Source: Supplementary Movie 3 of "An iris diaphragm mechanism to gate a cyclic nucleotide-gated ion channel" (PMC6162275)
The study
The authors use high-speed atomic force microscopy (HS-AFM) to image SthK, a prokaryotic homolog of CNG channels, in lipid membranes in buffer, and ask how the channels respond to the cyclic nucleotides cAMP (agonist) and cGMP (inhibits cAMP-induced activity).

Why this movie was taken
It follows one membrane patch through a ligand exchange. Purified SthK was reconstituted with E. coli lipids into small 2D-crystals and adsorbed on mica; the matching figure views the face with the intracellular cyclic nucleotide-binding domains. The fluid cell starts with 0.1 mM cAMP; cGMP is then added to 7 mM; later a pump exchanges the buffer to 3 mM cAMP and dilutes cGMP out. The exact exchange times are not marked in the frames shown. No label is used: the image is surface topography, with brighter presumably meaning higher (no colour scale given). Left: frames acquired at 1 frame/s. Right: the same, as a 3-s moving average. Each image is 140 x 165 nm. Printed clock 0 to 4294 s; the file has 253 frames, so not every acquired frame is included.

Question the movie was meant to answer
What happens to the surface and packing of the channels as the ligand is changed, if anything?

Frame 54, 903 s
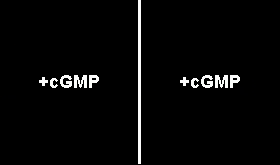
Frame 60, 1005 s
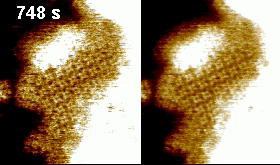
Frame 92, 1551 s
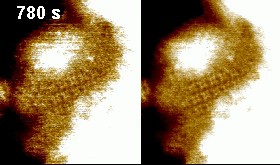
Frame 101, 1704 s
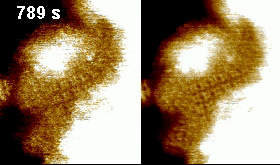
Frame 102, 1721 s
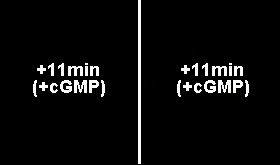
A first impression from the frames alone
Two channel arrangements coexist in cGMP, and the ordered one survives longest in its own interior. Seen: at 748 s the 11 nm lattice is clear in a band and weak in the shoulder, tail and lobe of the same scan. By 780-789 s the tail and lobe are smooth while the band's core keeps spacing and contrast, and by 1382 s the core has changed too. Inference: with freely exchanging ligand, independent tetramers should change at scattered sites, so loss from the edges suggests neighbour coupling, a mechanical cooperativity between channels in a membrane. Patchy mica adhesion, trapped material or tension could give the same map.

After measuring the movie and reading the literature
Channel crystal changes patch by patch, middle last
When the inhibitor cGMP is added, ion channels packed in a small membrane crystal do not all change at once: in the one patch of this movie a central band keeps the old packing for minutes, as the source paper itself reports and explains.

SthK channels sit in small two-dimensional crystals whose packing tells which state they are in: a wide cAMP lattice and a tighter one in cGMP. The first reader saw that at 748 s in cGMP the wide lattice is clear in a diagonal band and weak around it, and inferred coupling between neighbours.

The test that would settle the inference came out open. This movie skips most of the switch, so I ran a neighbour test on Movie 1. Nearest sites change at more similar times than shuffled sites of the same edge depth (p 0.019 with 16 sites, p 0.004 with 28), and frames before cGMP show no such similarity. But conversion chance by converted neighbours was 4/20, 4/32 and 7/20, timing did not follow edge depth, and higher sites tended to go earlier. Conversion is patchy; its cause is untested.

The observation holds. Before cGMP the wide lattice covers the patch. In cGMP the band keeps it while shoulder, tail and lobe fall to about the level of control directions in the same scans. The ordered area goes from 4432 pixels to 2056, 1353 and finally 296. At frames 60-63 about 58% of the deep interior is ordered, against 14% at 6-12 pixels from the edge; before cGMP these were 99% and 62%. Most loss lies in the unrecorded gap from 52 to 748 s. Within the 41 s shown, loss is equal at all depths of the band, so no inward front is seen here.

A late-surviving remnant appears in 3 of 3 patches. By my measure the deepest zone was clearly last in Movie 2; in Movie 1 it was not, although the authors' outlines show border-inward shrinkage.

The paper reports the finding. It gives border-to-centre propagation for this very movie, shows the band in Figure 4a, outlines and plots the shrinking area in Figure 3, and shows peripheral conversion after cAMP removal in Supplementary Figure 3. The Discussion explains it by neighbour number and calls it domino-like. The authors call the crystal packing a limitation, so this is not evidence for cooperativity in a native membrane. In MloK1, the nearest other case I opened, neighbouring tetramers were not affected.

So the observation is real and the reading is the authors' own. Coupling is my best explanation at about 60%, with local height or adhesion the main rival. Nothing new is left beyond an inconclusive neighbour statistic, and I score it low.

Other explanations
1. Fixed local height, bending or mica adhesion sets who converts when. For: in Movie 1 higher sites convert earlier (above); in Movie 3 ordered areas are lower (grey 306 against 364, r = -0.27) and later survivors were slightly lower before cGMP (239 against 256); the bulge lies beside the band. Against: converted channels are themselves 0.4-0.8 nm higher, which explains the during-cGMP difference but not the earlier one; Movies 1 and 2 have no such bulge. About 30%, alone or together with coupling.
2. Slow ligand access or trapped cAMP inside. For: slow change; uneven delivery cannot be seen. Against: reviewer and authors agree that concentration is uniform over the patch. About 5%.
3. Imaging artefact at slopes and edges. For: edges score low before cGMP too. Against: shoulder, tail and lobe were resolved earlier while the band is sharp in the same scans. Under 5%.
4. Independent random conversion. Against: nearest sites in Movie 1 are clustered in time (p 0.004 and 0.019). Not excluded inside 748-789 s of Movie 3. Under 5% overall.

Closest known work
PMC6162275 (source, opened): same patch, coexistence, border-to-centre order and neighbour-coupling explanation. Left over: only a per-site neighbour statistic, which I found clustered but inconclusive on cause.
PMC5034309 (MloK1 HS-AFM 2016, passages opened): nearest other paper; related channel in 2D crystals, where heights rose within the same molecules while neighbouring tetramers were not affected, with crosstalk only within a tetramer. Different channel, ligand removal.
PMC8664958 (bacteriorhodopsin HS-AFM 2021, search opening only, not opened): single-molecule kinetics; no comparison drawn.

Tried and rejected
Phase correlation gave zero shifts, possibly dominated by the fixed clock and saturated areas; not used. The 8.1 nm search in converted regions was not usable. A depth-graded front inside 748-789 s was sought at four thresholds and not found. Movies 1 and 2 were scored on automatically chosen reflections (13.8/16.8 nm and 15.2/15.7 nm) that do not match the published 11.6 nm cell, so areas are relative only; Movie 1 frames 243-262 were lost to a mask failure. My earlier use of the single connected island in Movie 1 as evidence against random conversion lacked a null; replaced by the shuffle test. In that test about half of the sites (9 of 16, 13 of 28) were already converted in the first bin, the fixed mask (7235 of 11441 px) trims the border, and choices of sigma and cut-offs were not varied further.

